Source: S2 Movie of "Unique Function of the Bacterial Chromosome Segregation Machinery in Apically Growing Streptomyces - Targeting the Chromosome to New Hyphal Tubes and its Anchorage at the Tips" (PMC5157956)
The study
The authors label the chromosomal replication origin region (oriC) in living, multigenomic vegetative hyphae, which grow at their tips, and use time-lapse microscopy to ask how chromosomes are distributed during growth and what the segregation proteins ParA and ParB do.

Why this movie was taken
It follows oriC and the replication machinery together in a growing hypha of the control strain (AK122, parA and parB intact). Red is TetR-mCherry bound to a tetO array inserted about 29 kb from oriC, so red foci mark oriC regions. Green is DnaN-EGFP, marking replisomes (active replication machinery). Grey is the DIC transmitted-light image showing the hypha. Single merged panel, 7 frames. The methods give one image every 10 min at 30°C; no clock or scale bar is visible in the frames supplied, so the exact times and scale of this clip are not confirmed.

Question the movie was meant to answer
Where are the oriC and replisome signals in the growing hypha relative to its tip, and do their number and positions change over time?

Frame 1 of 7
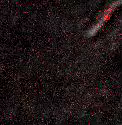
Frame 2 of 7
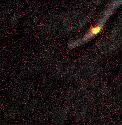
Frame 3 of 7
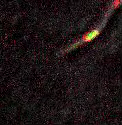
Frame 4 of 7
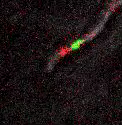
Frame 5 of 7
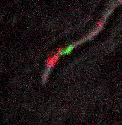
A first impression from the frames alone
Possible replisome handover: the frame-4 replisome lies where faint mixed DnaN/TetR signal already lay in frame 3. Seen: in frame 3 a thin streak of weak DnaN-EGFP and TetR-mCherry lies ahead of the bright replisome. In frame 4 the bright DnaN focus lies almost exactly at that streak, and weak TetR-mCherry remains near the spot the frame-3 replisome occupied. Inference: the notes' main track, one replisome moving up and one origin overtaking it, may join two complexes. A chromosome nearer the tip could have started or intensified replication while the first replisome ended or faded. The apparent origin catch-up in frame 4 would then be partly an identity switch, because the frame-4 leading origin could have come from the streak. If real, replication would be relayed between neighbouring chromosomes toward the apex.

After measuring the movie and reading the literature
Replication machinery follows the tip; no handover shown
In the one cell filmed, a faint coloured streak of unresolved origin lies where the DNA-copying machinery appears one frame later, but the machinery's forward step is what the growth of the tip predicts, so a handover between two machines is not needed.

Tests that failed or could not be run come first. My compression-artefact explanation did not pass its test: with the streak's colour neutralised, 0 of 7 recompressions recreated it. The brightness argument also fails, since edges of genuine foci show the same low blue and similar luma. Raw channels and faster imaging are unavailable, and no other movie has this strain with DnaN. The streak's cause is therefore open.

In growing Streptomyces tips, DnaN marks the copying machinery and TetR marks chromosome origins. The first reader asked whether one machine handed over to another between frames 3 and 4.

What is seen: 1 of 7 frames, in 1 hypha, has a weak yellow-green patch ahead of the bright replisome, about 16% of its integrated green and 2.5 times the brightest other secondary green blob. The frame-4 replisome lies within about 1 px of it. It is not noise or drift.

Whether it is DnaN is doubtful but unsettled. The authors' separate-channel panel of the same cell and time shows no distinct green there, only weak red specks, while another panel in that row shows a dim green spot that the movie carries at no more than 10 units, against 42 for the streak. That panel may have been contrast-adjusted.

The handover is not supported, whatever the streak is. Across 5 intervals in this hypha the replisome's step follows tip growth (r=0.96). Fitting the other 4 intervals predicts 18.5 px for frames 3-4; 18.0 was measured. Nor must the leading origin have come from the streak, because a strong red peak already leads the green by about 5 px in frame 3. These facts make one moving replisome region the simplest account, but five points from one cell, sampled every 10 min, cannot exclude a second complex lighting up at the same place. I put a relay at about 5%.

The ordinary part is in the source paper: Fig 5A shows this hypha, Fig 5B covers 32 hyphae, S9 gives duplication timing with ParB, and the Fig 7 model leaves the second origin with the replisome. Fig 5A also marks two DnaN foci later in this hypha, so weak DnaN from a separating fork is a plausible ordinary source of the streak (inference). No relay appears in the text and figures examined or in the open papers found. The raw EGFP image for frame 3 would settle whether the streak is fluorescence; imaging every 1-2 min would test a handover.

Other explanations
(1) Real weak DnaN-EGFP ahead of the focus, with the main complex still moving (sister fork or diffuse/moving clamp): about 45%, compatible with the best explanation. For: patch above file noise, not recreated by recompression, two DnaN foci marked later in this hypha in Fig 5A. Against: no distinct green in S8. (2) True handover between neighbouring chromosomes: about 5%. For: exact position match in 1 of 1 event. Against: no distinct second origin at the streak (red up to 42 against about 147), no frame with two resolved complexes exchanging brightness, step equals the tip-growth prediction. Cannot be excluded at 10-min sampling. (3) Pixel noise or drift: rejected. (4) Leading origin in frame 4 came from the streak: unnecessary, not excluded.

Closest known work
Nearest, opened: PMC5157956, the source, reports in the same cell the replisome near the tip-proximal oriC and capture of one daughter origin, and cites earlier work that replisomes follow the tip and chromosomes replicate asynchronously. Left as new: only the unexplained faint streak in one frame. PMC13121528 (opened at passages): DnaN-EGFP and oriC in germinating Streptomyces, asynchronous replication restated; no handover in those passages. PMC4852455 (opened, no replisome or DnaN hits). PMC11043382 (not opened, abstract only): Caulobacter replisome-like focus that does not replicate DNA. The original replisome-trafficking paper was not retrieved.

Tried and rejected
My first report called the streak a compression artefact at about 80%; I withdraw that, because 0 of 7 recompressions recreated it and the luma test failed its positive control. Limits of the recompression: it used already compressed frames, and the original codec was not identified. Also rejected: pixel noise, drift, an unusual jump. Chroma-gradient test modulo 16 showed only 2-px subsampling.

